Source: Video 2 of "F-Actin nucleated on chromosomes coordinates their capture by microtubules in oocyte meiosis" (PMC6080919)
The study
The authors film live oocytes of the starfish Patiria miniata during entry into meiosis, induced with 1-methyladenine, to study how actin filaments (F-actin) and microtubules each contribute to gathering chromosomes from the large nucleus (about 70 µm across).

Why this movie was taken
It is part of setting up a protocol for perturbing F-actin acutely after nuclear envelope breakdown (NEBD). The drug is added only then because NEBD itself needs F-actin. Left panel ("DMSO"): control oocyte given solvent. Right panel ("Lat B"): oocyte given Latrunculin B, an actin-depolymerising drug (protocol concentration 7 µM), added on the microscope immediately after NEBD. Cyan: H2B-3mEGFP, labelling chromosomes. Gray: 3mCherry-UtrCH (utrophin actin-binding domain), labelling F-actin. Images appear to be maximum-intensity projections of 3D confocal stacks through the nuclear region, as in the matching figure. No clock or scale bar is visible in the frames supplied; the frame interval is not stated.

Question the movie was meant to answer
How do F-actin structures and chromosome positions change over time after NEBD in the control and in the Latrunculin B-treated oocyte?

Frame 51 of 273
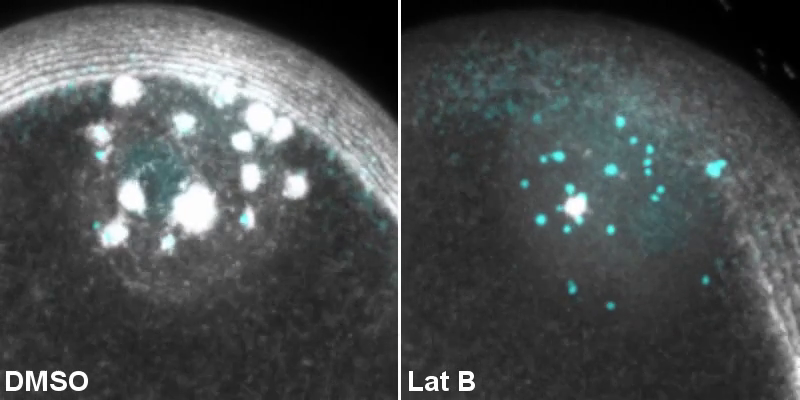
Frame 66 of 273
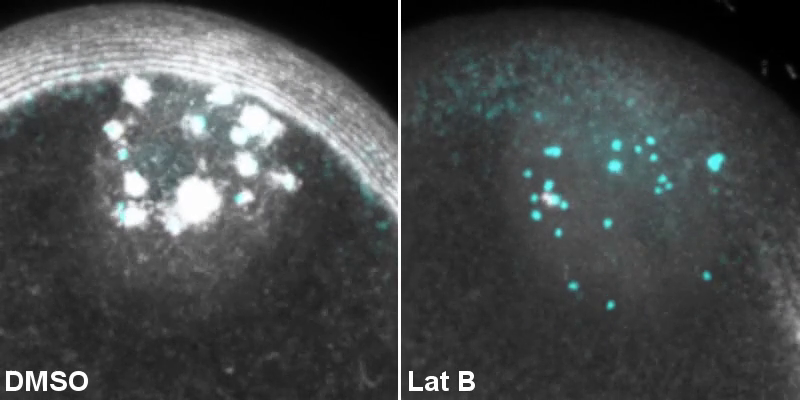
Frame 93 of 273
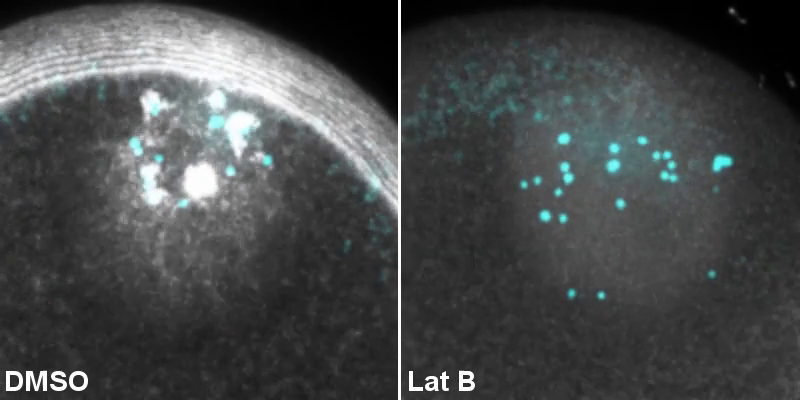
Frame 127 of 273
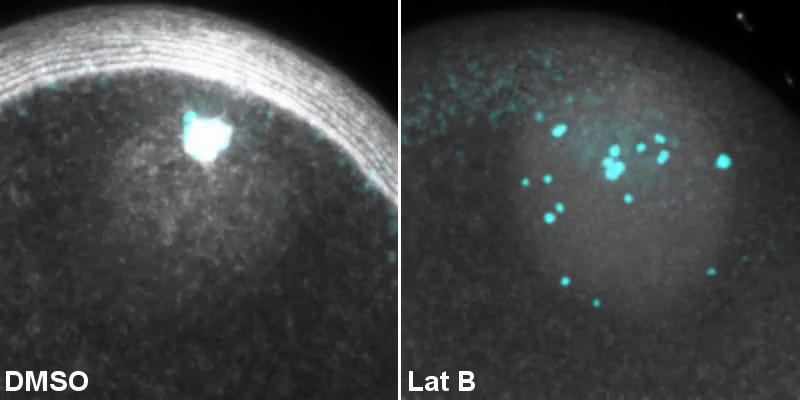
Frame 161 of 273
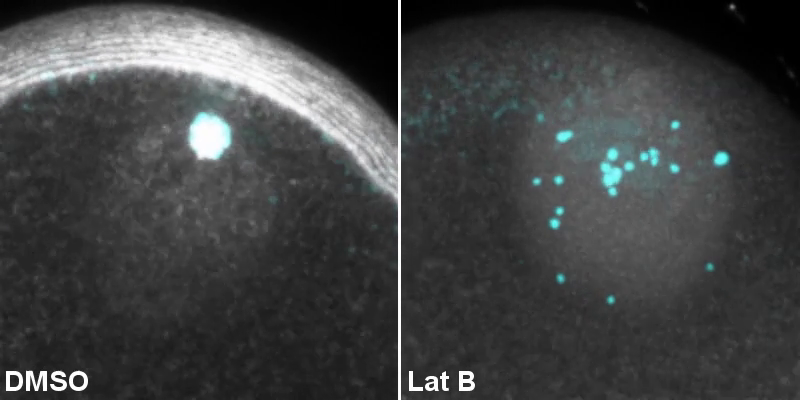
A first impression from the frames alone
Both oocytes show a sudden chromosome convergence at almost the same frames, with or without F-actin. Lat B chromosomes snap into compact columns between about 102 and 117, although hardly any nuclear F-actin has been visible since about 66. The control abruptly collapses into one mass between about 109 and 117. If the panels share a time base, a common clock could set this step, such as aster growth or maturation of kinetochore attachment. If patches were the only block to capture, the patch-free Lat B chromosomes should have been captured much earlier. Some earlier moves in the Lat B oocyte (51-66) may be such early capture, so the patch model is qualified rather than excluded.

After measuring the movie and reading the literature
Apparent shared chromosome jump is mostly coincidence
The control egg cell gathers its chromosomes in one burst 9-11 minutes after its nucleus opens, but in the actin-depleted cell only about three chromosomes jump near that time while others move earlier or later, so these movies give no good evidence for a shared clock.

First, what is missing: a shared clock would need 3D tracks of many oocytes aligned to nuclear envelope breakdown, with microtubules and kinetochores imaged. These movies give projected tracks of one oocyte per condition in Videos 2 and 3. The tests that could be run came out against the clock.

In starfish oocytes, contracting F-actin first brings chromosomes towards the asters; microtubules then catch them. The first reader saw control and Latrunculin B oocytes converge at nearly the same frames. Both panels share a 5 s, breakdown-aligned time base, with no splice near the event.

The control step is real: 11 of 16 fast moves fall at 9.2-10.9 min and mean speed peaks in minute 10. The Lat B event is real but small. About 3 of 23-25 spots leave the left cluster and join the central pair between frames 101 and 108. Only 1 of 26 fast Lat B moves lies in the control window, 3 of 26 at 8.5-10.9 min, and 18 of 26 before 6 min. These counts miss part of the trio because tracks break, and some early moves may be actin contraction, so they are a guide and not a census of captures. Still, a random window of the same length catches a Lat B move in 73% of draws.

The coincidence does not repeat: in Video 3, 12 of 21 control moves but 0 of 33 Lat B moves lie at 9.5-10.7 min. The paper's 13 pairs agree, at 9.21 against 6.16 min. Microtubule length rises slowly in both conditions in Fig. S2A, which leaves room for a mild time effect but shows no step.

The claim that actin was gone by frame 66 is wrong at the left cluster, where a clump persists to about frame 80. It may have delayed the trio, in line with the authors' patch model. But about 2 of 5 neighbours did not jump, the trio waited about 100 s after the clump faded, and Fig. S3 has a capture with a bright patch. That microtubules did the pulling is inferred.

Both '06:00' panels of Fig. 2B look, by eye, like frames near 8 min, so the Lat B panel hides this clump.

Conclusion: synchronous control capture and early, scattered Lat B capture are already in the source paper; their overlap in this one pair is most likely chance. A minor time-dependent factor is not excluded.

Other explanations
1. Common clock as the main control: about 5%. Needs synchronous peaks in many NEBD-aligned pairs; the tests that could be run came out against it (Video 3: 0 of 33 Lat B moves in the DMSO window; no Lat B speed peak in Video 2; 13-pair plots differ). For: one overlap in Video 2, and Fig. S2A shows microtubule length rising slowly in both conditions over 10 min (six oocytes). That rise is gradual and similar, with no Lat B step at 9 min (Fig. 3B agrees).
2. Artefact of splice, drift or projection: about 3%. Neighbours stay put and no repeated frames occur there. Projection can exaggerate tightness; 3D data are not available.
3. Residual actin contraction moved the trio: about 5%. Latrunculin A speeds contraction in this system, plausible for frames 29-50; by 100-108 no local F-actin above background is visible.
4. Pole movement or spindle assembly carries already attached groups: about 2% for the trio, possible for the right-hand group; not testable without microtubules.

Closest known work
PMC6080919 (source, opened) is the nearest: same oocytes, drug and timing measure; it already reports synchronous control capture and early, scattered Lat B capture in 13 pairs. Left as new: only the description of one late trio and one late F-actin clump in Video 2, and the likely '06:00' label slip; neither is a biological finding.
PMC5788506 (passages opened): Latrunculin A after NEBD speeds contraction about threefold, with chromosome loss; bears on early motion only.
PMC10014578 (passages opened): actin and microtubule clustering in pig and human oocytes; no matching timing claim in the passages read.
PMC6080928 (commentary): not available.

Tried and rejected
DMSO cyan-excess spread curve: unreliable, white patches hide chromosomes. First burst run failed for memory, repeated, then threshold and random-window checks. Clump as full cause of the delay: weakened, since about 2 of 5 neighbours stayed. Common clock: not supported. Not run: 3D tracking, microtubule or kinetochore imaging, more oocytes.

